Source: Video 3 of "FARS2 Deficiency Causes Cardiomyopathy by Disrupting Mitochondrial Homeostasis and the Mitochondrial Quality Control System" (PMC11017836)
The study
The authors ask what FARS2, the mitochondrial phenylalanyl-tRNA synthetase, does in the heart. They use patient variants, mutant mice, cultured rat heart cells and zebrafish embryos in which fars2 is knocked down with either of two morpholinos.

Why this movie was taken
It is one of three matching movies of live embryos at 50 hours post-fertilization (hpf): control-MO, fars2-ATG-MO (this one) and fars2-EI3I-MO. It is a single panel showing one embryo, apparently in transmitted light and natural colour; no fluorescent marker is mentioned. The only label is the treatment name. No clock or scale bar is visible in the first and last frames, and the frame interval is not stated. About half of the frames are repeats, so the picture may change only every second frame.

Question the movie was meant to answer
What do the body, the heart region and the blood circulation look like, and how do they move, in an embryo given this fars2 morpholino?

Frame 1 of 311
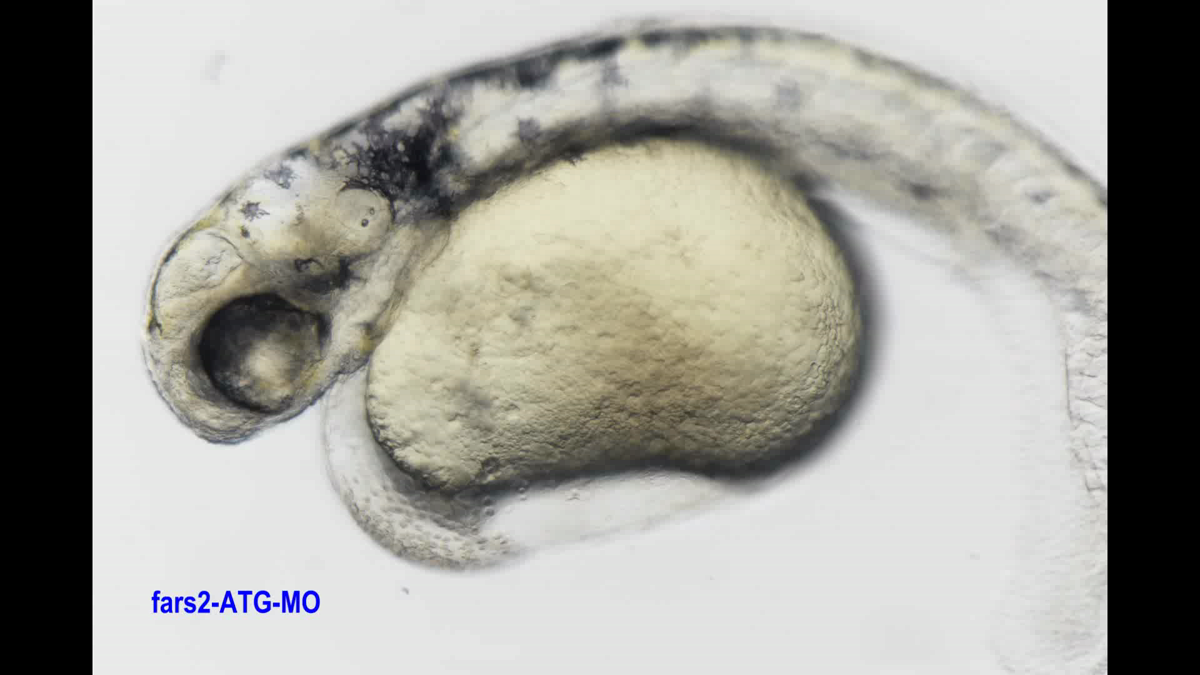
This is a living zebrafish embryo at 50 hpf, seen from the side. By this age a normal heart has looped into an atrium and a ventricle beneath the head. Blood leaves the ventricle for the arch arteries and aorta, and returns in veins that cross the yolk to the atrium. FARS2 loads phenylalanine onto mitochondrial tRNA, so that mitochondria can translate their own respiratory-chain subunits. The ATG morpholino should block fars2 translation, testing whether the developing heart and circulation depend on it.

The embryo has built its basic organs: a pigmented eye with a lens, an ear vesicle with two otoliths, branched melanophores and segmented trunk muscle. But fluid has collected around the heart and yolk. The pericardial region below the head bulges as a thin-walled, mostly clear sac, and another clear space lies under the yolk. The trunk bends ventrally around a large, rounded yolk. Small cell-like bodies crowd the lowest part of the front sac; they are probably pooled blood cells, though cells of the sac wall could look similar. Such oedema often accompanies weak pumping in zebrafish, but faulty fluid balance or morpholino toxicity can also cause it. I cannot clearly resolve the chambers, and one still cannot show heartbeat or flow.

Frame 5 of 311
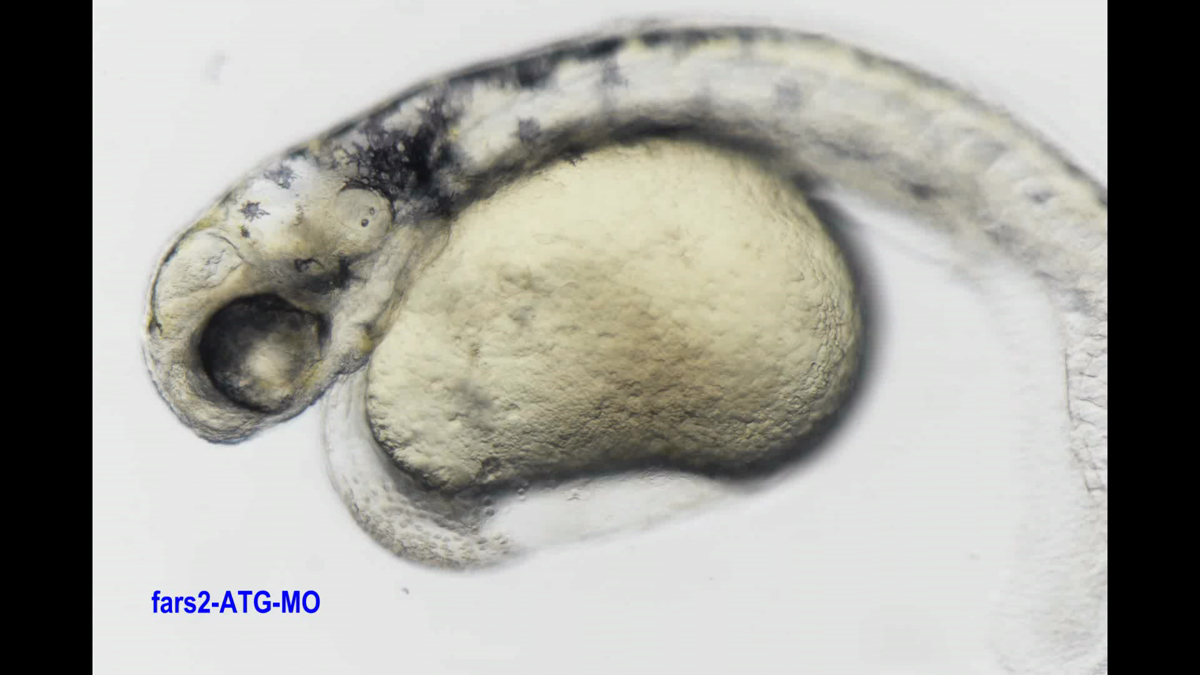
The heart is probably the narrow structure that now shows inside the pericardial sac. Two fine lengthwise lines run from the tissue under the head down between the yolk and the outer sac wall, where the first frame showed mostly clear fluid. They fit the two walls of a thin, stretched heart tube. In other zebrafish with pericardial oedema, the heart is often drawn out between its arterial and venous ends and loops poorly. The lines appear in a single step, much larger than the gradual video sharpening that follows, so the tissue itself probably changed shape or focus. One such step cannot show whether the heart is contracting or filling, and folds in the sac lining could look the same.

The cell-like bodies low in the sac keep their positions, and I see no stream of cells over the yolk. A few separate, rounded cells sit on the lower yolk edge just behind the sac, probably blood cells, but this interval is too short to judge whether they travel. The sac, yolk and trunk hold their shape.

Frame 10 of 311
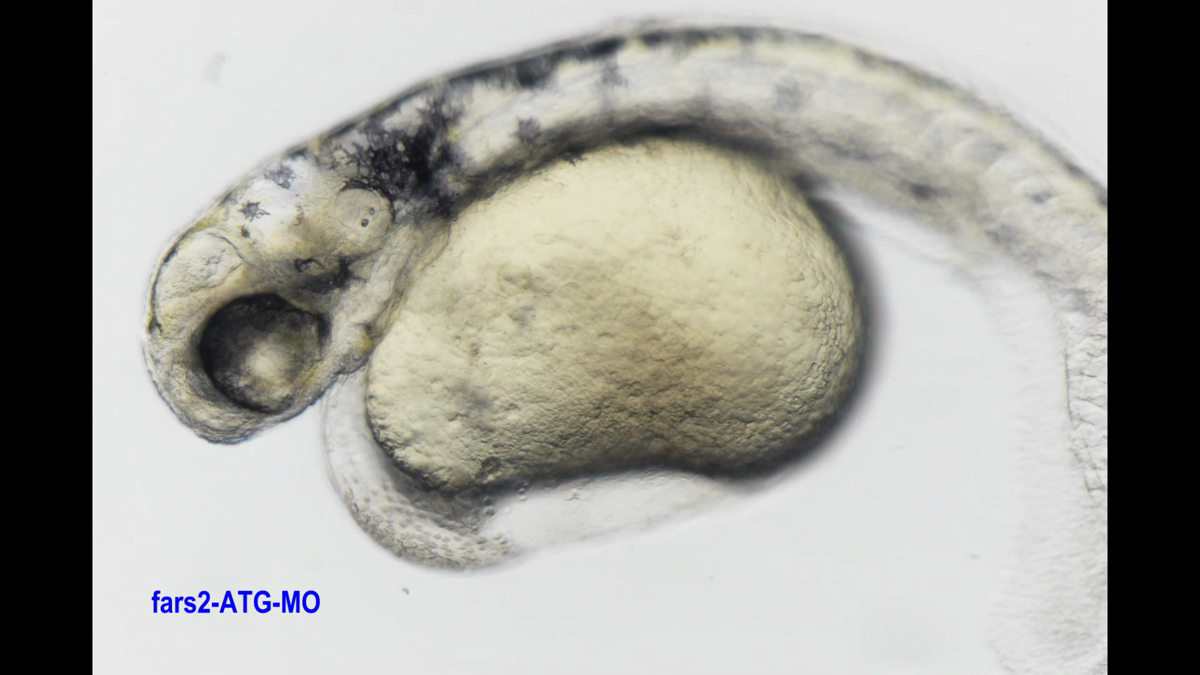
The heart has probably moved within the pericardial sac. The paired lengthwise lines that I read as the walls of a stretched heart tube are gone from the upper sac, which is now almost clear between the yolk and outer wall. A thin tube that changes width, or swings out of focus against the yolk, could do this. The change comes in one step, several times larger than the compression flicker, while the head beside it stays still. It is only one change of state, however, so it does not yet make a rhythm, and I cannot follow a chamber wall inward and back.

The cell-like bodies low in the sac still do not stream, and similar, sparser bodies are scattered farther up, toward the head. Fixed spacing over a curved surface fits cells of the sac wall or overlying skin, so my earlier preference for pooled blood looks too strong. The separate rounded cells on the lower yolk edge have not clearly advanced. The oedema, yolk and trunk keep their shape.

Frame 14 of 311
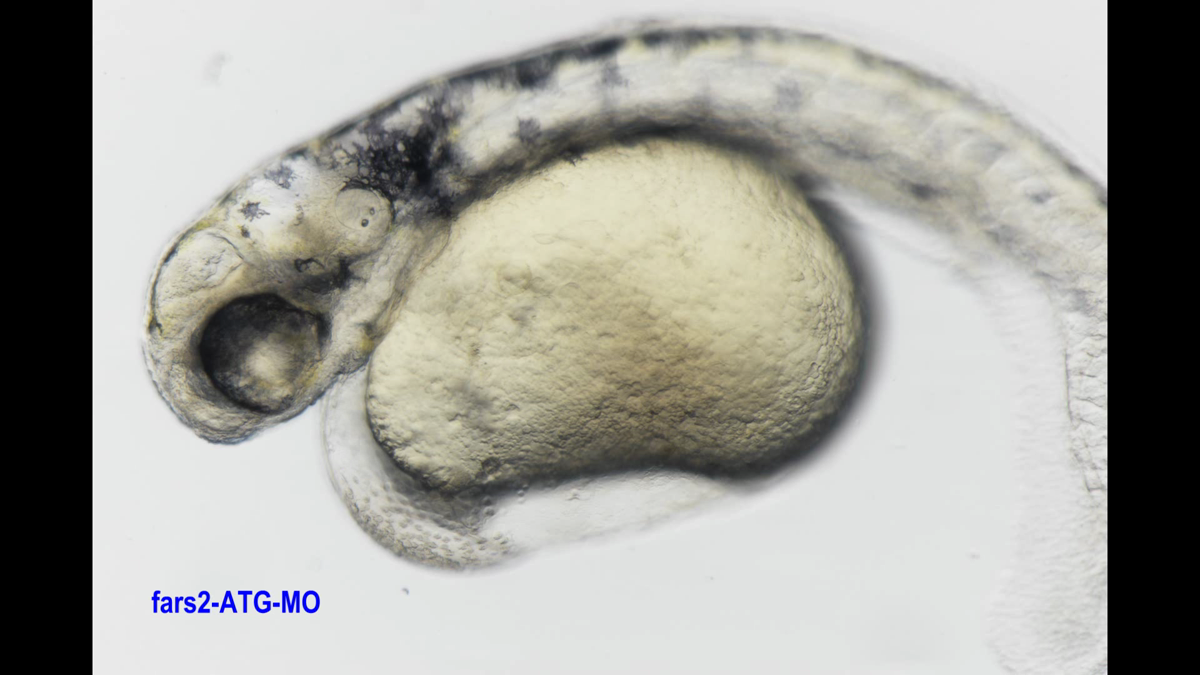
The heart region has changed again, so motion inside the sac is now more likely than flicker. The upper pericardial sac clears further under the head, while the fluid nearer the outer sac wall and the shading along the lower yolk edge darken slightly. The upper and lower parts of the sac thus change in opposite directions, as expected if a stretched tube shifts or its two ends fill in turn. The head and eye beside them stay steady. No second appearance of the paired lines has come yet, so I cannot call this a rhythm.

The cell-like bodies low in the sac keep their arrangement, again favouring cells of the wall or skin. The few rounded cells on the lower yolk edge have slipped a fraction of their width, which is too little to call flow. The head, trunk and oedema are unchanged. Their intact form does not show that the circulation works: other zebrafish embryos survive for days without blood flow [PMC7554775], because oxygen diffuses in through the skin.

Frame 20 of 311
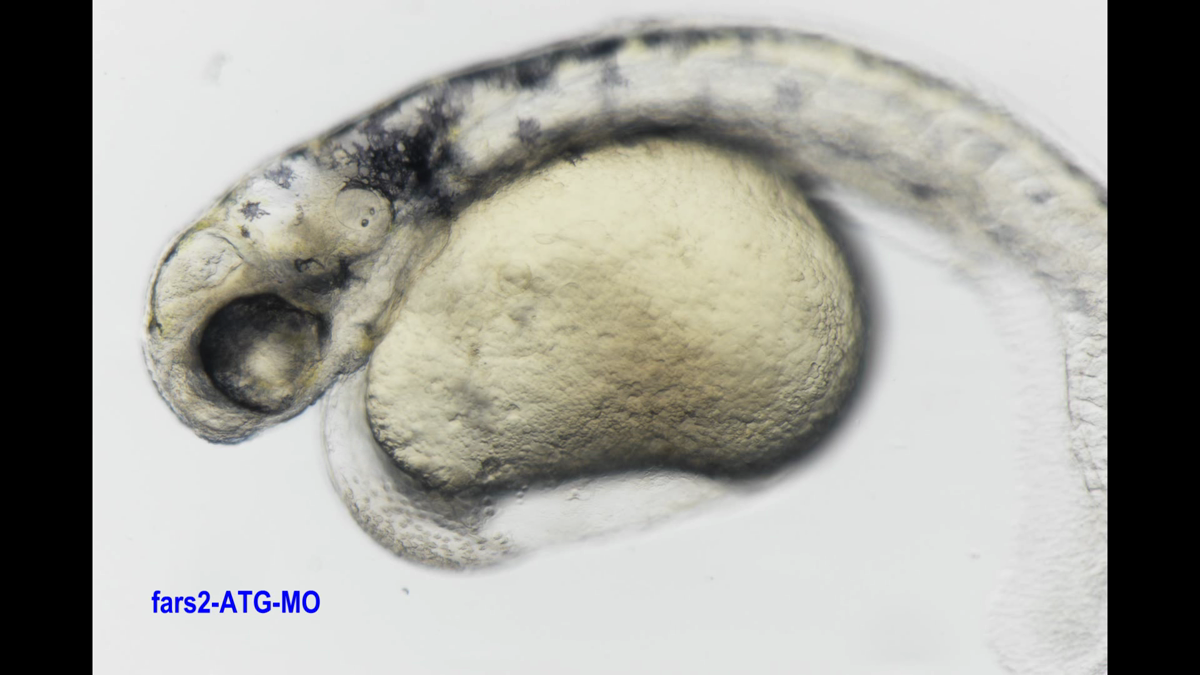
The heart shows itself again, probably at the start of a new beat. A greyish band now lies lengthwise in the upper pericardial sac, from the tissue under the head down alongside the yolk, where the sac was almost clear at the start of this interval. At the same moment the fluid near the outer sac wall brightens. The band lies where the paired lines stood earlier, so a stretched tube refilling or swinging back into focus would explain it. Paired lines, then a clear sac, then a band could be one cycle of about 18 to 20 frames, but one return cannot establish a rate.

Little is carried along by this. The cell-like bodies low in the sac stay put, and no stream of blood crosses the yolk. The rounded cells on the lower yolk edge, however, have slid by roughly half their own width since the previous beat-like cycle began, down and toward the head. That is the direction of blood returning to the heart, so a very slow venous creep is possible. The oedema and the body are unchanged.

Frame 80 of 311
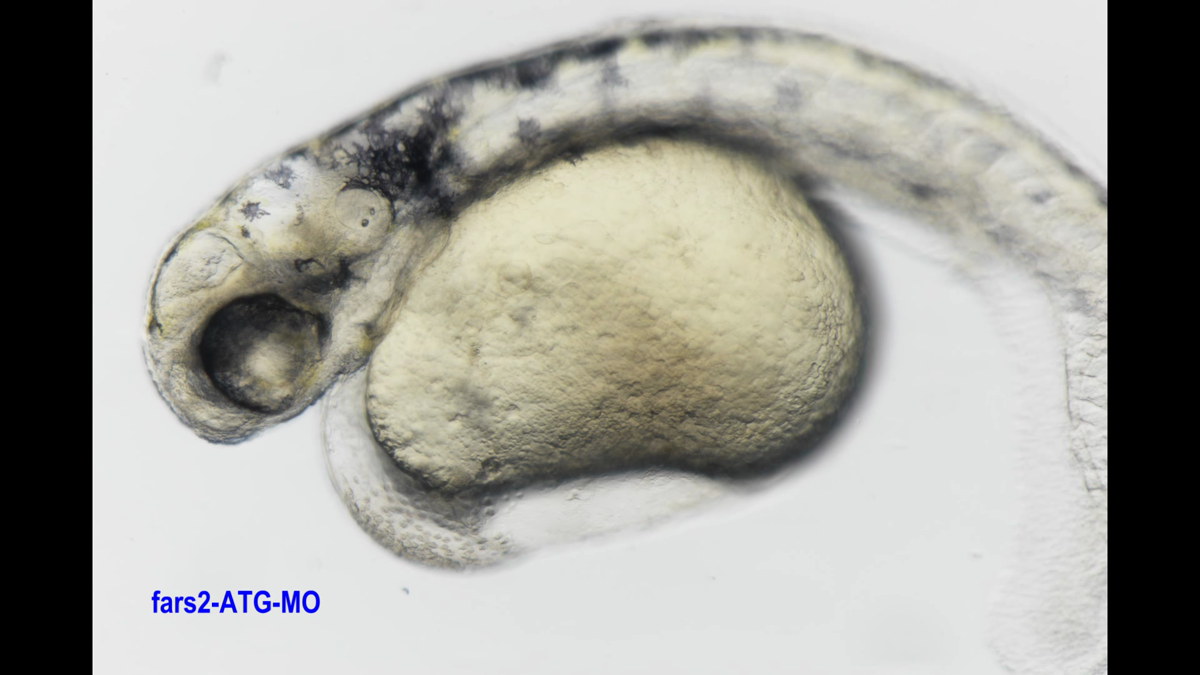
The heart beats, weakly and regularly, as a thin, stretched structure in the sac. Over about three cycles of 19 frames each, a grey band in the upper sac becomes a pair of narrow lines, clears, and then returns. The outer and lower parts of the sac change in the opposite sense while the eye and head stay still. The change is about four times the compression flicker and confined to the heart region, which argues against whole-body movement. I cannot separate atrium from ventricle.

The longer interval shows that blood is moving, but only just. Rounded cells creep down the front of the yolk in a loose file and slide along its lower edge toward the sac, covering about one and a half cell widths in these three beats. The control embryo carries returning blood over the same part of the yolk. They are therefore probably blood cells in the venous inflow, crawling where they should stream. The bodies low in the sac stay fixed, as wall or skin cells would. Poor ATP supply from faulty mitochondrial translation could weaken contraction, but oedema stretching the tube could do so too.

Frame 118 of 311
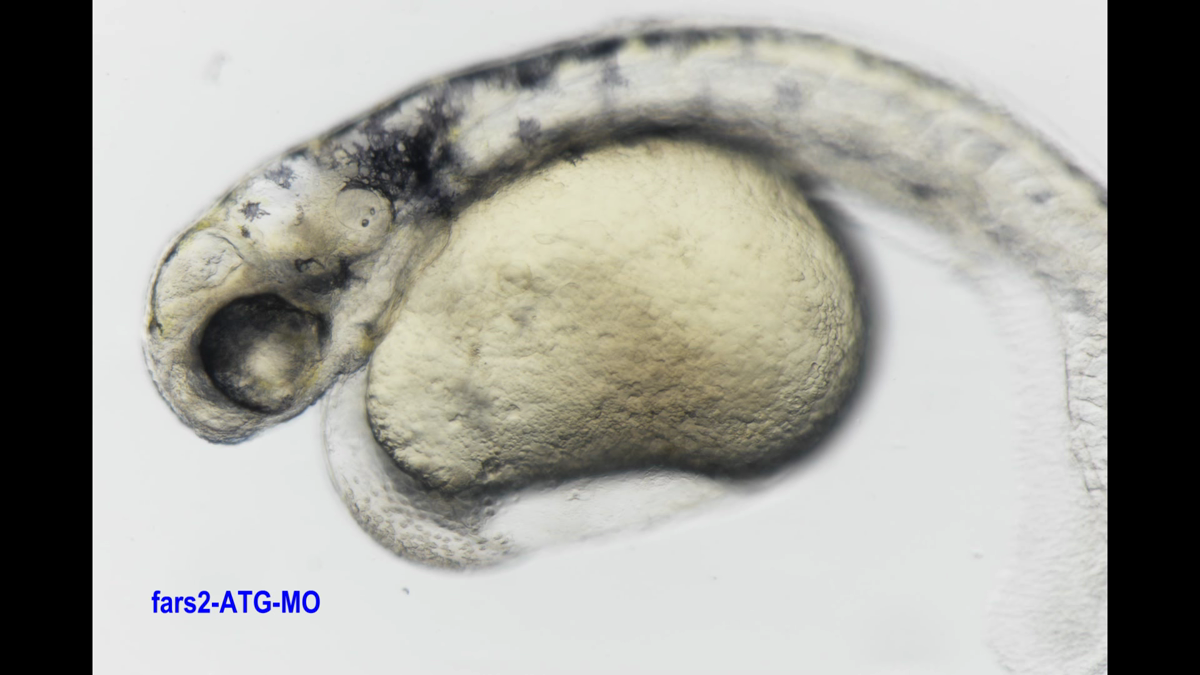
The heart keeps its regular, weak beat for about two more cycles. The fine lengthwise lines return in the upper pericardial sac, between the head and yolk, and then fade, while the eye, otoliths and yolk outline stay still. Their return once per cycle in the same place supports the reading as the walls of a thin heart tube, and makes fixed folds in the sac lining unlikely.

The beat moves very little blood. The rounded cells on the lower yolk edge slide on by roughly one cell width toward the sac, and those higher on the front of the yolk creep downward. None streams, and no cells can be seen racing through the trunk. The bodies low in the sac keep their arrangement, and the oedema neither drains nor visibly grows. Weak muscle, poor filling, leaky valves or few blood cells could each leave the return this slow, and this view does not separate them.

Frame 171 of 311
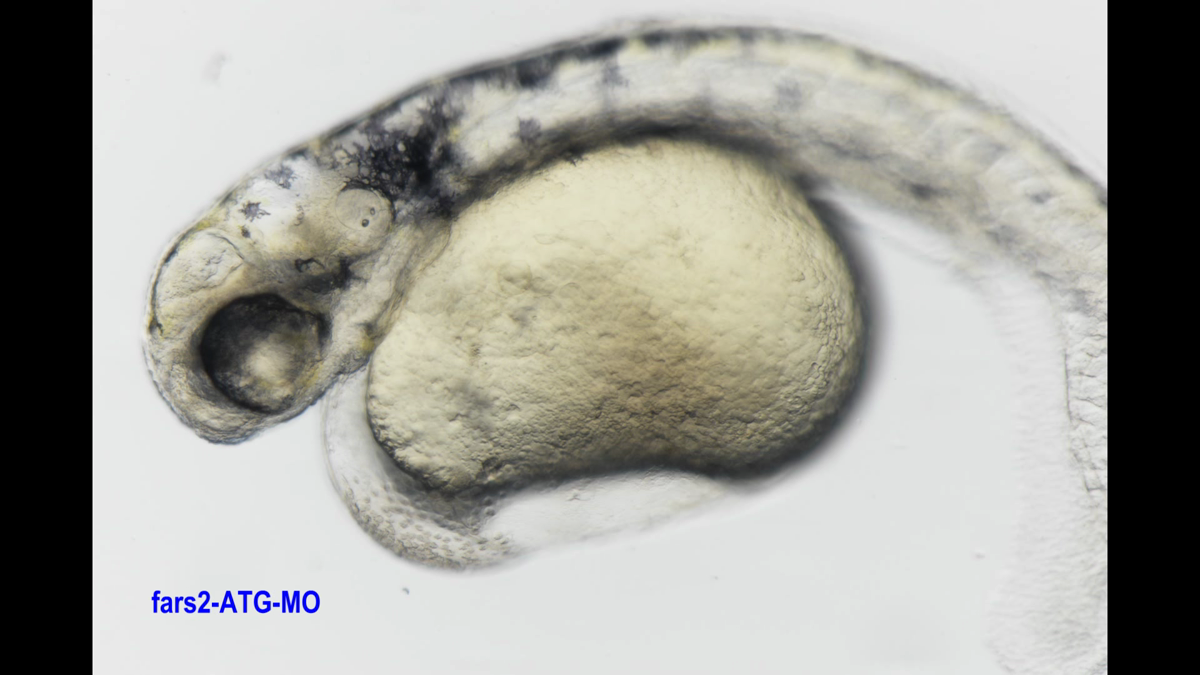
The heart goes on beating at the same pace, and a trickle of cells keeps creeping toward it. The upper sac passes through band, lines and clear fluid nearly three more times. Each swing is opposed by the outer and lower sac and is well above the flicker, so a beat is established even though chambers are not resolved.

Rounded cells inch down the front of the yolk, most by no more than about half their width per beat. Those at the lower edge slip out of the clear space and gather beside the sac, so fewer remain visible along the edge now. This fits blood draining slowly into the heart's inflow. The grey patches on the front of the yolk do not move and are probably out-of-focus pigment cells. The small bodies low in the sac stay fixed too.

The oedema is steady. In other zebrafish, water entering through the skin accumulates when circulation and kidney filtration fail, but that is probably too slow to see in a clip like this, so a constant volume does not mean fluid balance has recovered.

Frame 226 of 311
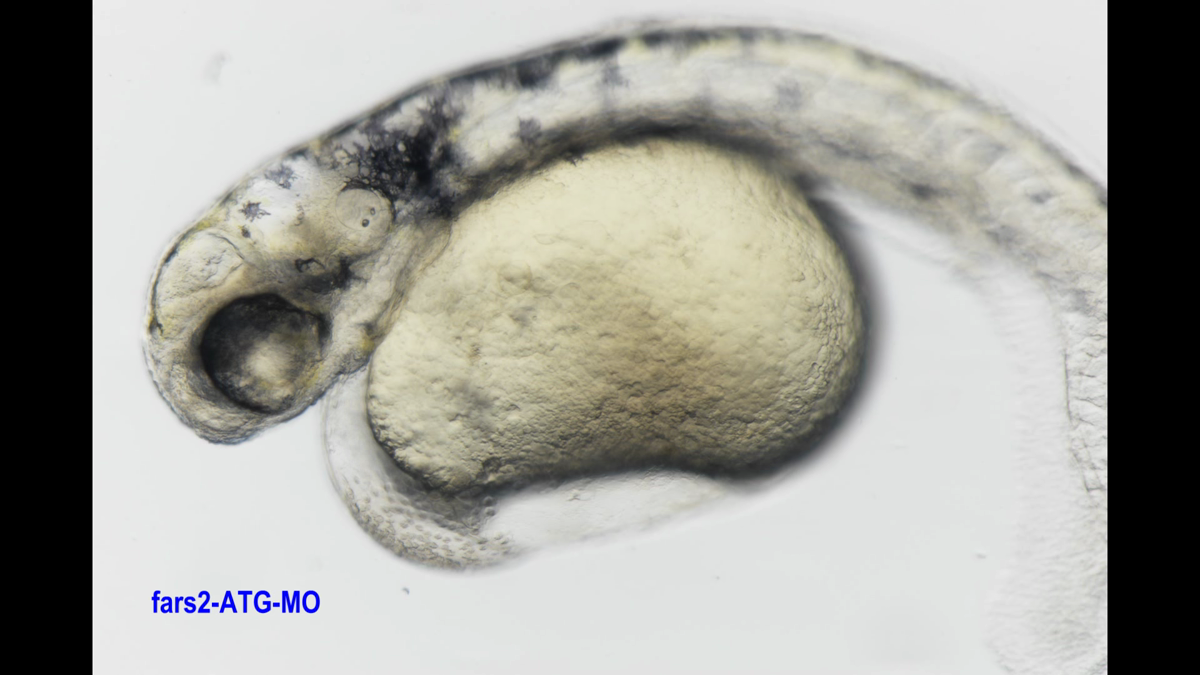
The heart keeps its rhythm, with about three more beats, and the venous creep continues. Shading inside the sac alternates between its upper and its outer and lower parts as before. On the front of the yolk the file of rounded cells shifts down by a few cell-fractions, the lower ones faster than the upper ones, and the last cells on the lower edge reach the sac and drop out of view. No cells stream. In the control embryo, by contrast, cells change from one image to the next over the yolk and in the head and trunk vessels.

The small bodies low in the sac and the grey yolk patches hold their pattern, as attached cells would. The trunk stays still, without a twitch. That need not mean failing muscle, because zebrafish embryos are often anaesthetised for filming, and anaesthetic can also slow the heart, as shown in adult fish [PMC7554775]. The control, however, shows that fast flow is detectable in this kind of view. The near-absence of flow here is therefore real for these vessels, though a hidden deep stream cannot be excluded.

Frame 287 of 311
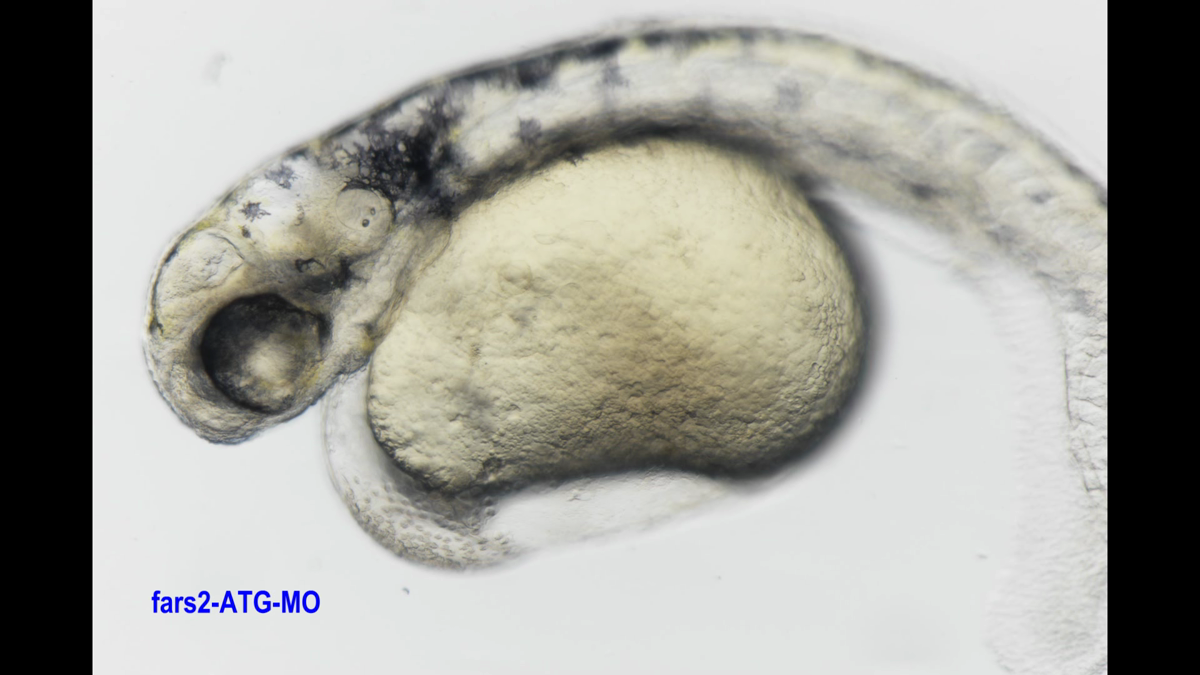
The embryo stays oedematous while its heart completes about three more weak beats. The shading in the sac still alternates well above the flicker, with the same timing. Cells on the front of the yolk go on creeping ventrally: the uppermost move less than their own width, while lower ones cover two or more. Such slow, uneven progress fits a nearly stalled venous channel more than a driven stream. The small bodies low in the sac and the grey patches on the yolk stay in place.

The yolk itself adds a clue: it ends in a blunt, rounded rear, with no clear tubular extension along the bent trunk, whereas the control embryo has one. In normal zebrafish that extension forms during the first day, before the embryo relies on circulation. Its apparent absence hints that not every defect follows from a failing heart, but swelling and bending could also have distorted or hidden it. Broader loss of mitochondrial function, developmental delay or morpholino toxicity could contribute. Earlier work with two fars2 morpholinos also reported enlarged yolk, delayed growth and curved trunks [PMC8440837].

